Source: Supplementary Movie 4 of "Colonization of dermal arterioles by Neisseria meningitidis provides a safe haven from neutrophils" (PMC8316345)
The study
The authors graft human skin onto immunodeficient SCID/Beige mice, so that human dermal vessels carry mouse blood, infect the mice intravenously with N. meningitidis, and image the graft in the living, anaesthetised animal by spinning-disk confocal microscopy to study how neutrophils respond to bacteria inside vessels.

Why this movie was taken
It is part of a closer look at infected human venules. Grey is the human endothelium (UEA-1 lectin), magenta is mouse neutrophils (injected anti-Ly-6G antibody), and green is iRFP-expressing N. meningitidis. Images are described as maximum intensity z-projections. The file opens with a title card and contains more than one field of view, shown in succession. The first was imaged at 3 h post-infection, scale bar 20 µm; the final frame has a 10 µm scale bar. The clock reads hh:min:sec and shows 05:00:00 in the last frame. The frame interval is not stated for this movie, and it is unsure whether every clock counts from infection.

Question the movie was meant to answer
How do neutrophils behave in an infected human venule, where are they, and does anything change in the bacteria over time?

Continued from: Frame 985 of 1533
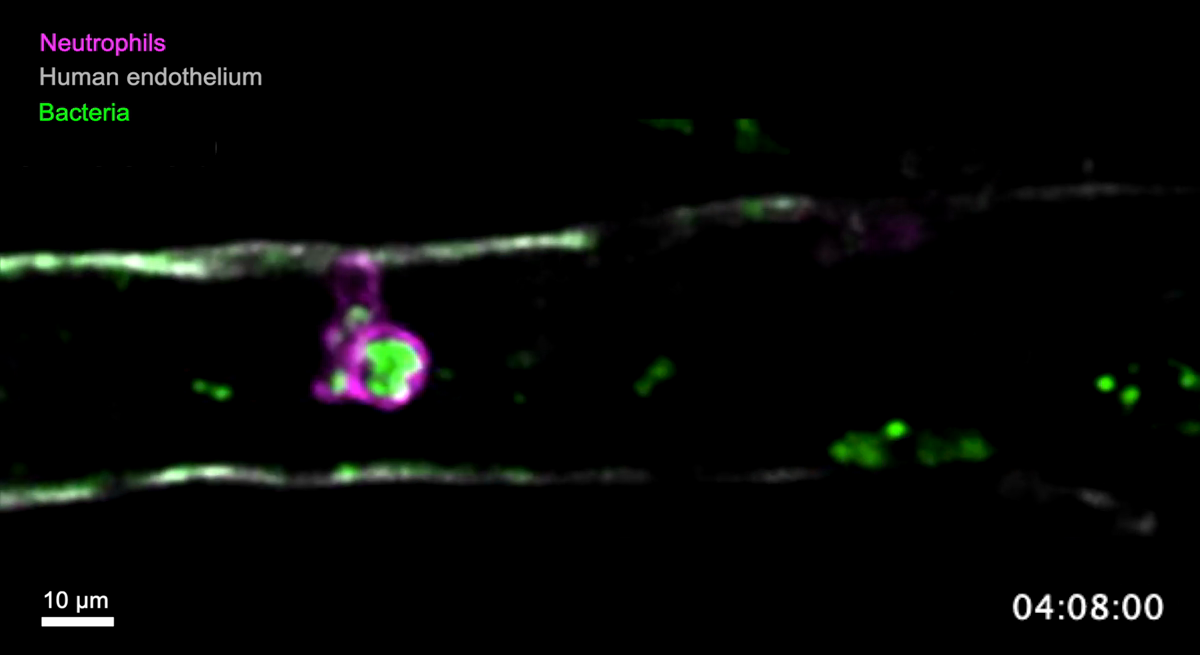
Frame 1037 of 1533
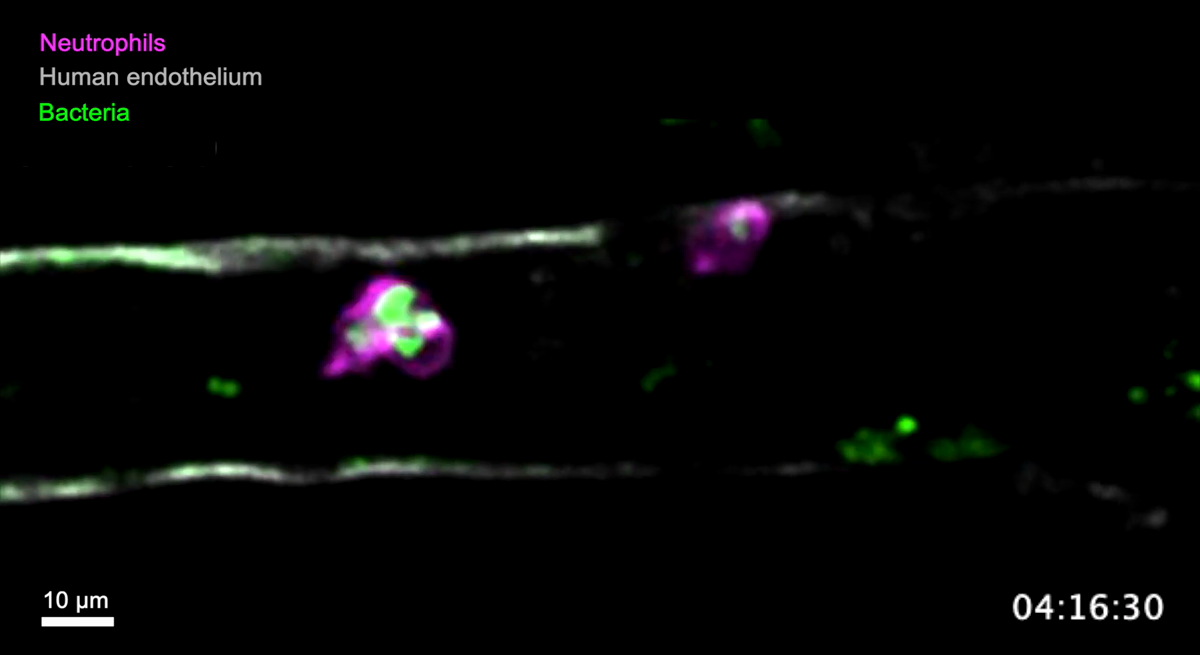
The third neutrophil crawls in along the upper wall, already carrying bacteria, and stops over meningococci there. A compact bacterial spot rides at its rear from 04:08:30 to 04:09:30 as it returns to the sampled depth and stretches along the endothelium over the bacterial patch. By 04:10:30 the cell has drawn up and the spot, now at the wall, becomes very bright and pale. It stays bright to 04:16, then dims to a small core inside a rounded Ly-6G ring at 04:16:30, while the adjacent wall shows little bacterial signal. The core is thus at least partly cargo brought along; its sudden brightening at the patch fits added capture, though a depth change could contribute. Its pale look may be only Ly-6G overlapping iRFP. The cell also extends a process into the lumen.

The heavily loaded neutrophil and its partner lose their visible wall contact after 04:11 yet remain in place, supporting attachment outside this plane. The loaded cell's cargo becomes notched and lobed again, so clustered, rotating phagosomes fit better than fusion. Its signal stays strong, with no clear digestion, and most distant wall-bound bacteria persist.

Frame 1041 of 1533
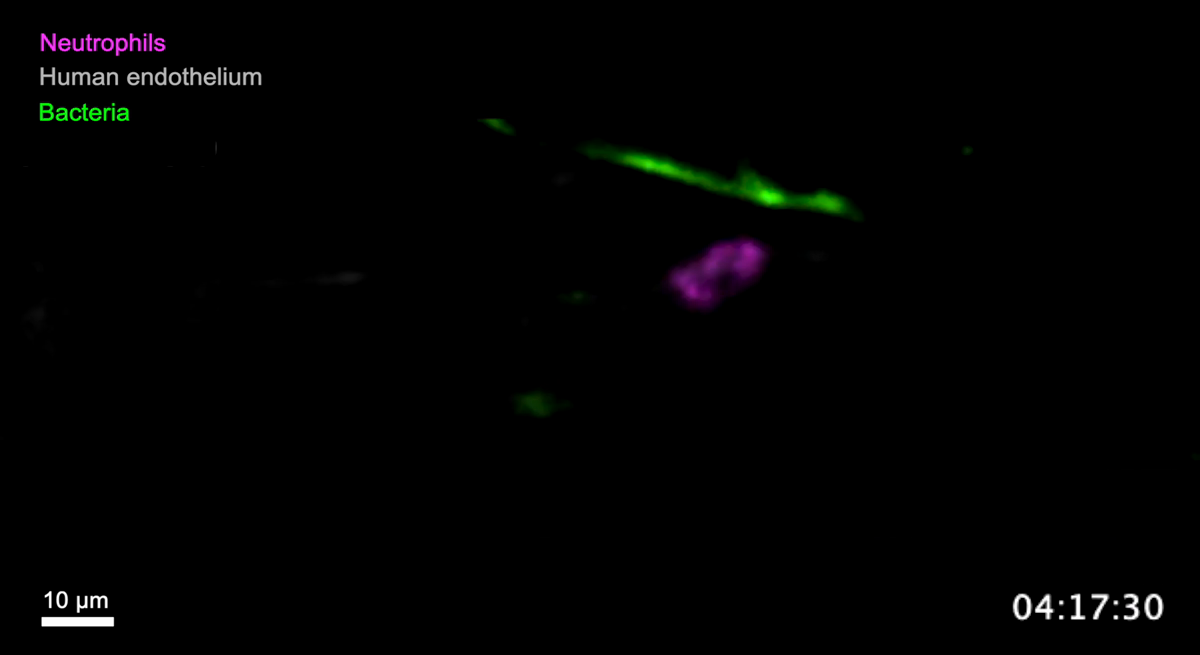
The two cargo-carrying neutrophils stay active up to 04:17:00, but what follows is almost certainly a jump in the sampled depth or position rather than clearance. By 04:17:00, the weakly loaded partner of the heavily loaded neutrophil pushes or trails a process several micrometres farther into the lumen, while the bright cargo remains lobed and in place. The core of the neutrophil at the upper wall partly regains its brightness, so its dip 30 s earlier was probably a depth change, not digestion.

Thirty seconds later, both UEA-1-marked walls and the loaded pair vanish together, and a strip of meningococci about 40 µm long appears. Bacteria that divide over tens of minutes cannot grow this fast, so the strip was probably already there, outside the earlier view. A neutrophil a few micrometres from it shows no bacterial signal. It could be a different cell, or a section through the upper-wall neutrophil that misses its cargo, so this is not evidence of digestion or release.

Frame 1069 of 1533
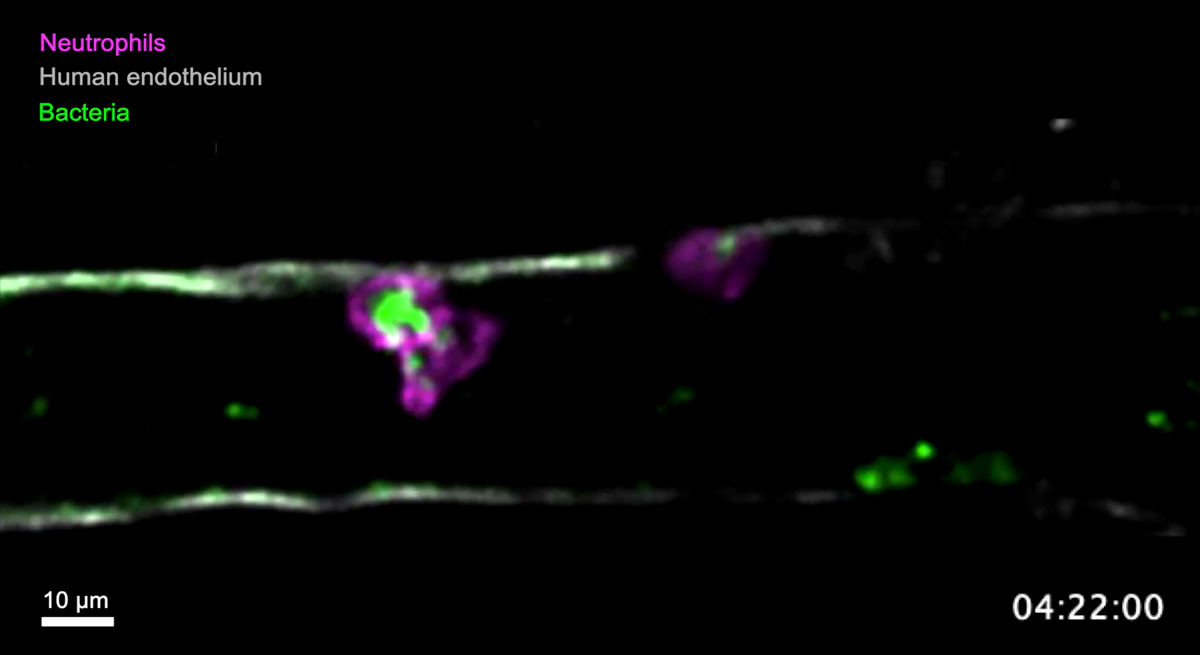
The venule returns within 30 s with its wall-bound meningococci and the same loaded pair, confirming that the blackout was a sampling jump. The long bacterial strip lies outside the nearer UEA-1-marked wall and fades by 04:20:30 with no neutrophil visible on it, so it probably sits at another depth or in an adjoining vessel rather than having been cleared. Two faint patches within the vessel, one central and one by the upper wall, appear and fade over the same minutes, so they too probably follow the sampled depth.

The heavily loaded neutrophil and its partner then reorganise without travelling along the vessel. They start spread along the lumen, compact by 04:19, and by 04:20:30 line up across it, with the loaded cell against the upper wall and its partner reaching inward. Adhesion probably holds them while actin reshapes them. The main cargo turns and changes outline but stays bright, with no sign of digestion; smaller bacterial signals lie in the partner's process.

The upper-wall neutrophil extends a process, then retracts it by 04:22, keeping its small core.

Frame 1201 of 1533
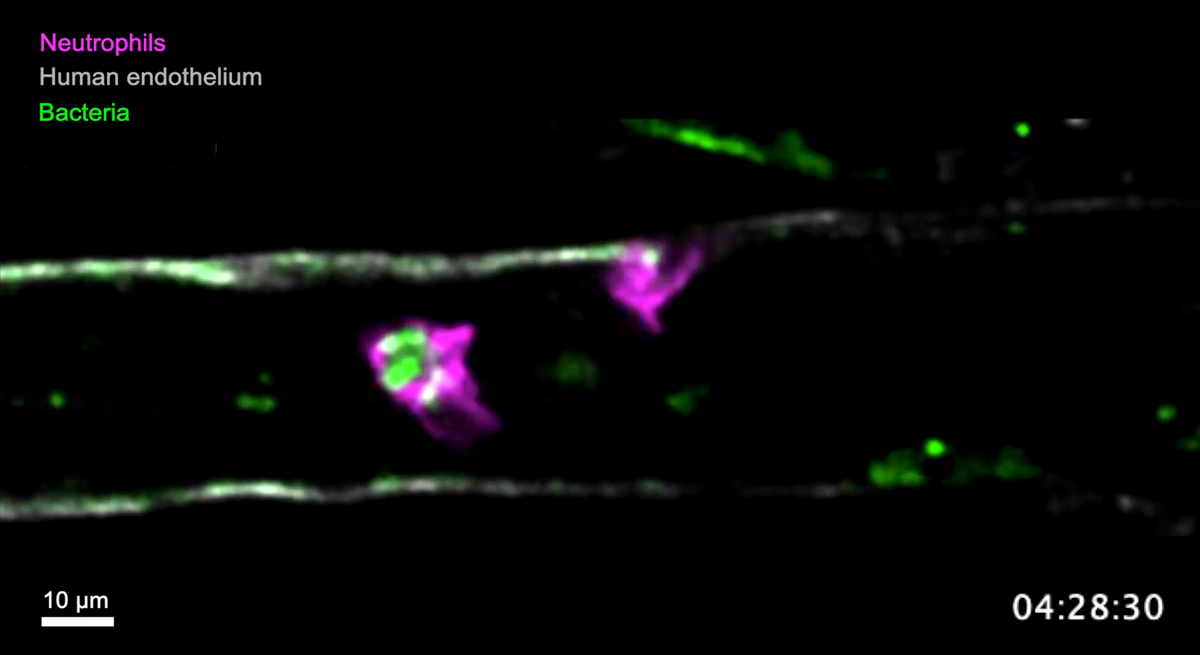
The upper-wall neutrophil resumes crawling and reaches an adherent meningococcal patch. At 04:23 the long strip outside the vessel reappears together with faint patches inside it, all within one time point, so the sampled depth has shifted again and the strip was never cleared. The neutrophil reaches along the wall toward the nearest patch, draws back, and at 04:25 is rounded beside it; the authors outline this patch with several others. From 04:25:30 it pushes a process over the patch, covering it by about 04:26:30. By 04:28:30 it has moved about 5 µm toward the loaded pair, sits over the patch's former site and points a thin process into the lumen. The patch is no longer visible separately, which fits capture or simple covering. The pale spot inside the neutrophil could be its old core, new bacteria or bacteria on the wall.

The loaded pair forms a faint extension to the upper wall at 04:25, then loses it and shifts a few micrometres inward, with a process pointing toward other outlined bacteria. Its cargo separates into lobes but stays bright, giving no clear sign of digestion.

The outlined bacteria probably sit on the vessel's near or far wall. The central and right patches persist; a small piece disappears without visible neutrophil contact as the outside strip dims too, so depth sampling may explain that loss.

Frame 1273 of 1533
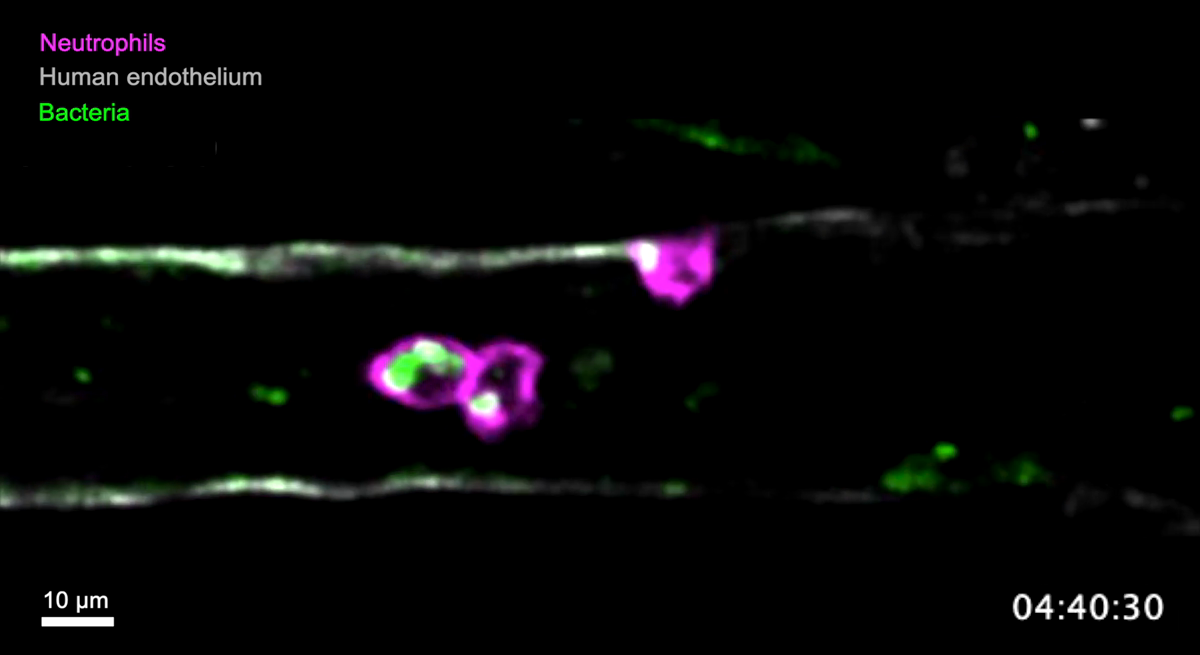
The neutrophils mostly hold and sort their meningococci, with one brief reach toward more. The overlapped pair separates into two Ly-6G outlines by 04:30:30, each with its own bacteria, and the two stay in contact while moving little once tissue drift is allowed for. At 04:32 the partner stretches a pointed process several micrometres, reaching the edge of the central patch, then withdraws it within a minute, leaving the patch in place; contact does not commit the cell to capture. The partner's own signal gathers into one compact spot, as expected of a phagosome.

The heavily loaded cell's cargo rounds up by 04:32:30, then splits into lobes and ends as a crescent, fitting several phagosomes being rearranged. It stays bright, so digestion is still not evident. One pale compartment now sits well inside the Ly-6G rim beside a purely bacterial one. Simple overlap with the cell edge explains this less well: internalised Ly-6G or ingested endothelial glycans are possible.

The upper-wall neutrophil rounds up, then sends short processes along the wall and into the lumen without leaving. Its pale spot shifts to the wall-facing edge, so wall bacteria remain an alternative to cargo. Nearby patches persist uncollected.

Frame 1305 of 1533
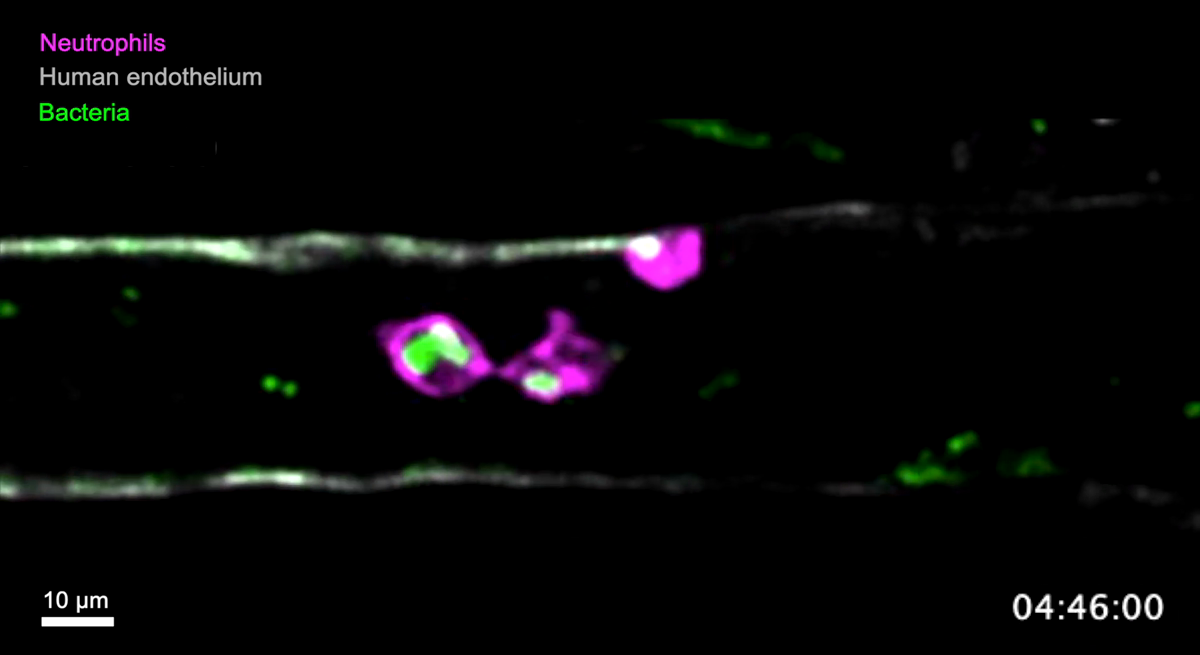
The partner neutrophil now reaches for the faint central meningococcal patch again, this time more persistently. Its front touches the patch by 04:41:30, draws back, then extends over it at 04:44, while its existing cargo rides at the rear as a compact spot, as in a polarised crawling cell. By 04:46 only faint bacterial signal remains at the front edge, and another process points into the lumen. No second mass appears inside the cell, so covering or early capture is more likely than finished uptake.

As the partner stretches away, its broad contact with the heavily loaded neutrophil narrows to a thin Ly-6G-positive bridge, probably a membrane tether or residual adhesion. The loaded cell stays nearly in place, briefly pushing out a process at 04:44; its lobed cargo remains bright.

The upper-wall neutrophil extends along the endothelium, then rounds up again by 04:45. Its pale spot stays at the wall within about 2 µm, so cargo and wall-bound bacteria both remain possible.

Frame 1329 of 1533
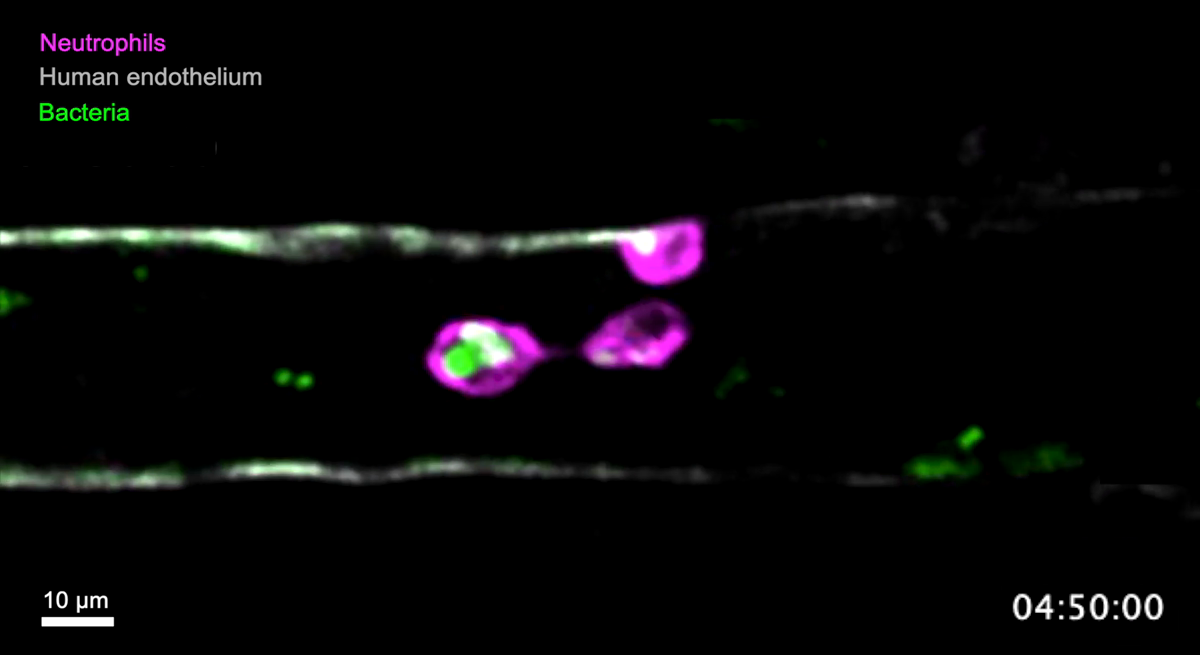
The partner neutrophil polarises and crawls away from the heavily loaded cell, moving about 9 µm after allowing for tissue drift. It passes fully over the central patch, and the bacterial signal there falls to near background between 04:46:30 and 04:48, while the nearby right patch stays visible. This fits uptake, but the cell still covers the site and bacteria outside the vessel also fade, so a depth shift is possible. By 04:48 the partner has redirected its front toward the upper-wall neutrophil, nearly reaching it at 04:48:30, then compacts into an oval by 04:50. The link between the pair stretches to about 5 µm as a much thinner Ly-6G-positive strand, which favours a membrane tether over broad adhesion. The loaded cell retracts its far-side process and shifts about 5 µm the same way, either crawling or being pulled.

The partner's compact bacterial spot dims stepwise to a weak remnant. Digestion or quenching is possible, but a depth shift is at least as likely. The loaded cell's cargo stays bright, with a round bacterial compartment distinct from a pale one.

The upper-wall neutrophil spreads briefly, then rounds, its pale spot still at the endothelium.

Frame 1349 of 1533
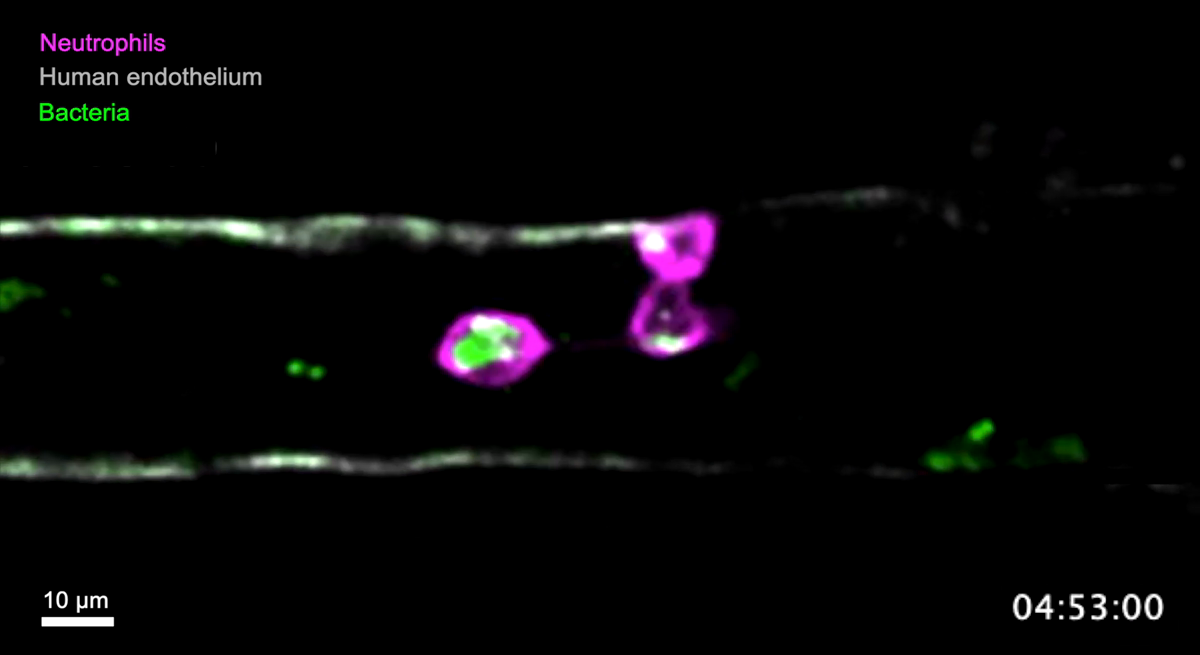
The partner neutrophil swings its front from along the lumen to the upper-wall neutrophil and makes contact with it. It elongates down the vessel by 04:51, sprouts a new process toward that cell by 04:52, touches it by 04:52:30, and the two are broadly apposed at 04:53. This is probably actin-driven repolarisation. In other tissues, neutrophils attract one another with leukotriene B4 (PMC7372224), but a chance encounter is equally possible here.

As the partner moves a few micrometres, beyond tissue drift, its link to the heavily loaded cell roughly doubles in length, to about 12 µm, and thins to a barely visible strand. The loaded cell stays put, so the strand is not noticeably pulling it.

The partner's bacterial signal brightens again at the edge opposite the new contact. This weakens digestion as the cause of the earlier dimming. That edge lies beside the former central patch, so the signal could be old cargo back in view, bacteria gathered from the patch, or both. The loaded cell's cargo becomes more irregular but stays bright, the upper-wall cell's pale spot remains at the endothelium, and the right patch persists.

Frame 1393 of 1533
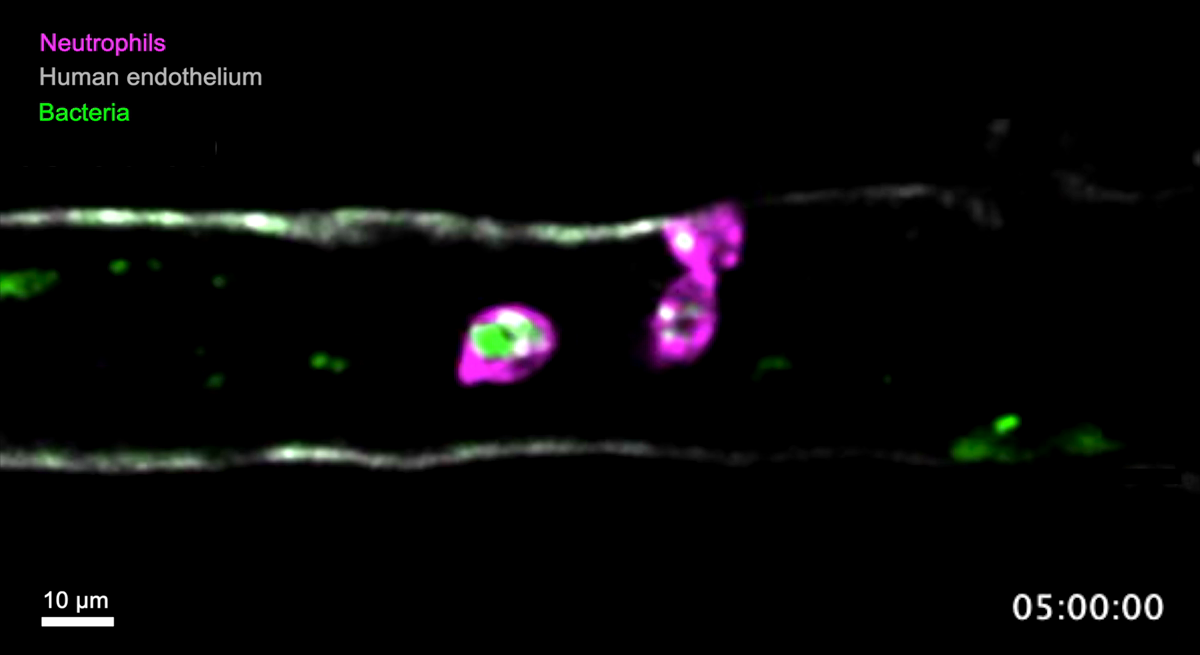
The two partners finally disconnect, and the partner leaves bare the site of the patch it had crossed. The strand, still faintly visible at 04:54:30, is broken by 04:55, leaving a stub on the heavily loaded cell that retracts by 04:57. This fits a membrane tether, though part of it may have left the imaged depth. The loaded cell then points the opposite way, with a blunt Ly-6G-rich extension that persists to 05:00, yet hardly moves relative to the tissue.

As the partner compacts against the upper-wall neutrophil, the central patch's site is uncovered from about 04:55:30 to 04:57:30 and shows no bacteria, while the right patch stays visible. This is the best support for capture in this vessel, although the central patch has vanished before with changing depth. The partner then stretches back over the site, and its compact mass becomes small scattered spots, through dispersed phagosomes, turning or early breakdown. The upper-wall cell's pale spot separates slightly from the endothelium, modestly favouring cargo.

The main cargo has not shrunk or visibly dimmed through the hour, but about half its area sits at the top of the display range, so moderate loss would be hidden. Several bacterial spots near 04:59 to 04:59:30 are brief and coincide with return of signal outside the vessel, which fits a depth shift better than growth.

